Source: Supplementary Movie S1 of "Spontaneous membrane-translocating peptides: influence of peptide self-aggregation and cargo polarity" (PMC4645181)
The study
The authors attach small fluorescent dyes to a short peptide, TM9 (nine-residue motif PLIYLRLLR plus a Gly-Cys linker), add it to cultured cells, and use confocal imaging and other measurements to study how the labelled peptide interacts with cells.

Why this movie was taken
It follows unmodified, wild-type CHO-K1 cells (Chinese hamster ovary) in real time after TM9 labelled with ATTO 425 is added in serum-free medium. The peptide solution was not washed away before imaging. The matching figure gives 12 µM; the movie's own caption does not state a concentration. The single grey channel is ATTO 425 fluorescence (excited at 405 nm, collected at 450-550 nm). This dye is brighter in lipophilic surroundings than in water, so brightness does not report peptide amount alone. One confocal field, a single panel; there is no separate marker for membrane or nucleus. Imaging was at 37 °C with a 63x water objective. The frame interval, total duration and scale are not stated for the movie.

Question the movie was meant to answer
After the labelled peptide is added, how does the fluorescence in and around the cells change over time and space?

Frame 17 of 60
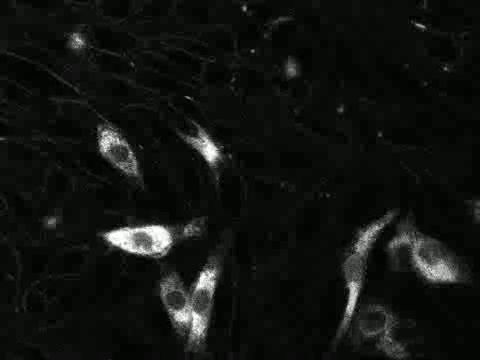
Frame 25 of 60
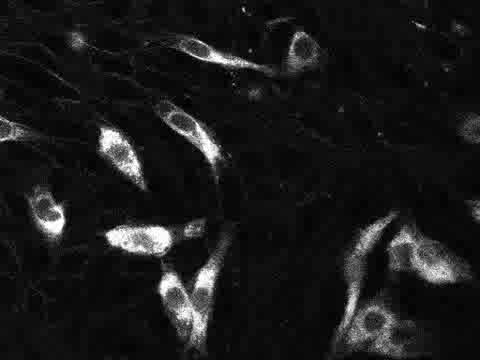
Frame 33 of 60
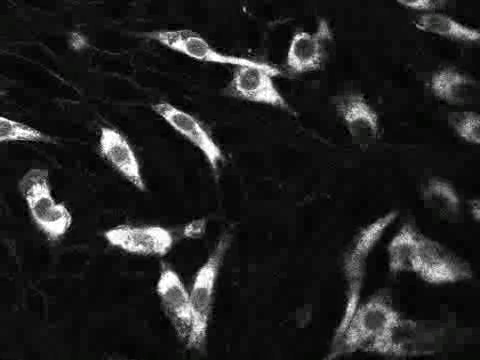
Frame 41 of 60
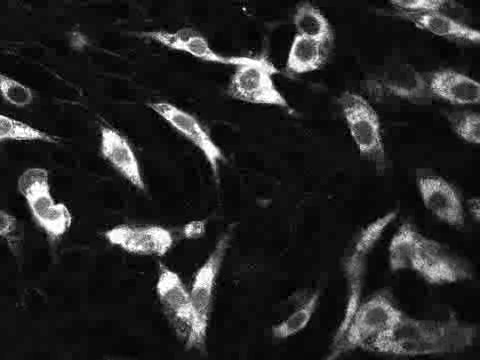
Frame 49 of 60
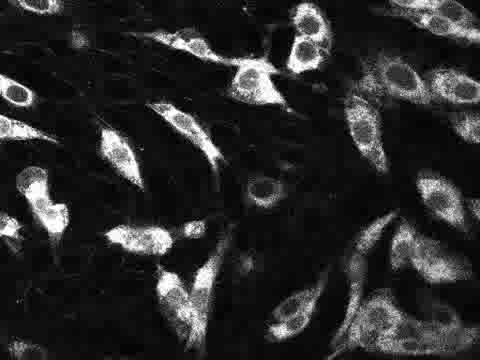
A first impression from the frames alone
Label starts on one side of the nucleus and travels around it as a front. Seen: in several recruits the first signal is a spot, cap or crescent beside the nucleus. It then creeps along both flanks, closes into a ring and reaches the far end of the cell. The central cell goes from faint crescent near frame 41 to near-closed ring by frame 49. Inference: entry at one surface site, then spread and binding along ER and nuclear envelope, which are continuous. The slow spread suggests dye repeatedly captured by membranes rather than freely diffusing. Alternatively, dense perinuclear membranes simply pass visibility first.

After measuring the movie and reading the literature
Peptide enters at one spot, spreads across cell
In most of the normal hamster cells measured (9 of 11) the glowing peptide brightens first on one side and later farther away, as the source paper already describes and plots, at a speed broadly like the peptide's diffusion as the authors measured it.

Wild-type CHO-K1 cells do not light up evenly when TM9-ATTO 425 is added. A cell stays dark, one spot or cap appears, and the label creeps outwards. In the left-hand cell a spot at frames 16-17 becomes a cap against the nucleus, climbs both flanks and reaches the far end about ten frames later. In the central cell a crescent at frame 41 nearly closes by 48-49. The other two named cells are weaker: the one beneath the spindle fails the matched test, probably because of a bright neighbour, and the one above the ring cell is too dim to show more than a starting spot.

What is untested should come first. There is no membrane or ER marker, no z-stack and no impermeant dye. A surface breach is not seen in the named cells, whose first spots lie 3-10 micrometres inside the outline. Travel along ER and nuclear envelope is a guess, and local damage is not excluded.

What is seen is the one-sided start and the delay. With every pixel normalised to its own final level and brightness partialled out, delay grew with distance in 9 of 11 wild-type cells, against 1 of 11 PgsA-745 and 1 of 8 GAG-cleaved cells. That argues against dense membrane simply becoming visible first, although the origin does sit in bright cytoplasm in 7 of 11 cells. The controls are not perfect: GAG-deficient cells fill far more slowly, their absolute lag in seconds may be similar, and GAG-cleaved cells are saturated and nearly as asymmetric by an earlier measure. Compression refreshes at frames 13, 25, 37 and 49 blur some onset times.

The slowness needs no new cause. With time and scale inferred from Figure 3a, a simple diffusion model gives median values of 3 to 12 square micrometres per second in four cells, range 1-22, around the paper's own 5.5 in cytoplasm, which the authors already ascribe to membrane interaction. This is order-of-magnitude agreement only.

The paper already reports the finding: entry zones, spread into the rest of the cell, and a lag proportional to distance, shown and plotted in Figure 3a-b in what looks like a crop of this movie, with loss of zones without GAGs. Other papers describe the same zones for arginine-rich peptides. The ring closing round a dark nucleus is a descriptive detail that follows from local entry and diffusion around an obstacle. Real, known, low interest.

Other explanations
1. Dense perinuclear membrane passes visibility first, uniform entry: ~10% as main cause. FOR: the origin lies in the brightest fifth of the final cell in 7 of 11 main cells (4 of 8), and in ring and above brighter sectors are earlier (-0.55, -0.72). AGAINST: the origin is equally bright in S2 (8 of 11) yet only 1 of 11 S2 cells shows a distance-dependent delay; brightness is partialled out in the 9 of 11.
2. Travel chiefly along continuous ER/nuclear envelope after local entry: ~20% as dominant route; untested, no marker. The label fills the whole cytoplasm, not just the envelope.
3. Local membrane damage or a dying cell: ~15% contribution; untested. FOR: left cell has a dim rounded protrusion and a filled nucleus by about frame 50. AGAINST: the paper ran WST-8 to exclude toxicity; most cells keep a dark nucleus.
4. Focus change or cell motion: <3%; drift small, cells start at different times.
5. Video compression: explains some timing (frames 25, 49), ~2% for the spatial order.

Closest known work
Nearest: PMC4645181 (opened, source). Same movie and same phenomenon, with lag against distance plotted. Left as new: only the description of the ring closing round the nucleus and a rough diffusion fit.
PMC8639150 (opened, passages): direct translocation of CPPs 'often seemed to originate from specific areas of the cells', citing Duchardt 2007, Hirose 2012, Wallbrecher 2017, Ziegler 2005 and Allolio 2018 (those not opened). Same behaviour, other peptides; no perinuclear front in passages read.
PMC6964662 (opened, passages): review describing fast entry of arginine-rich CPPs via nucleation zones at higher concentration.
PMC5490399 (listing only, not opened): GAG binding and non-endocytic octaarginine translocation by NMR.

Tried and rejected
Window-wise spread of half-rise times did not separate the movies (11.75 main, 11 S2, 15 S3). Per-nucleus asymmetry over rise time separated S2 (0.07) but not S3 (0.33) from main (0.38), one S2 nucleus reached 0.40, and the division by a slow rise favours my reading. Replaced by the distance test with controls, which 2 of 11 main cells fail: beneath (-0.18) and 308,52 (0.12). Front position in the 'beneath' box was unusable because of a neighbour. Onset segmentation failed for the Figure-3a-like cell, no baseline frames. The single-value fits of a check were loosened to ranges by a check. A square-root-of-time test was not run; a diffusion fit was used instead. Literature searches for a perinuclear travelling front found nothing relevant. Nuclei and paths were chosen by hand.

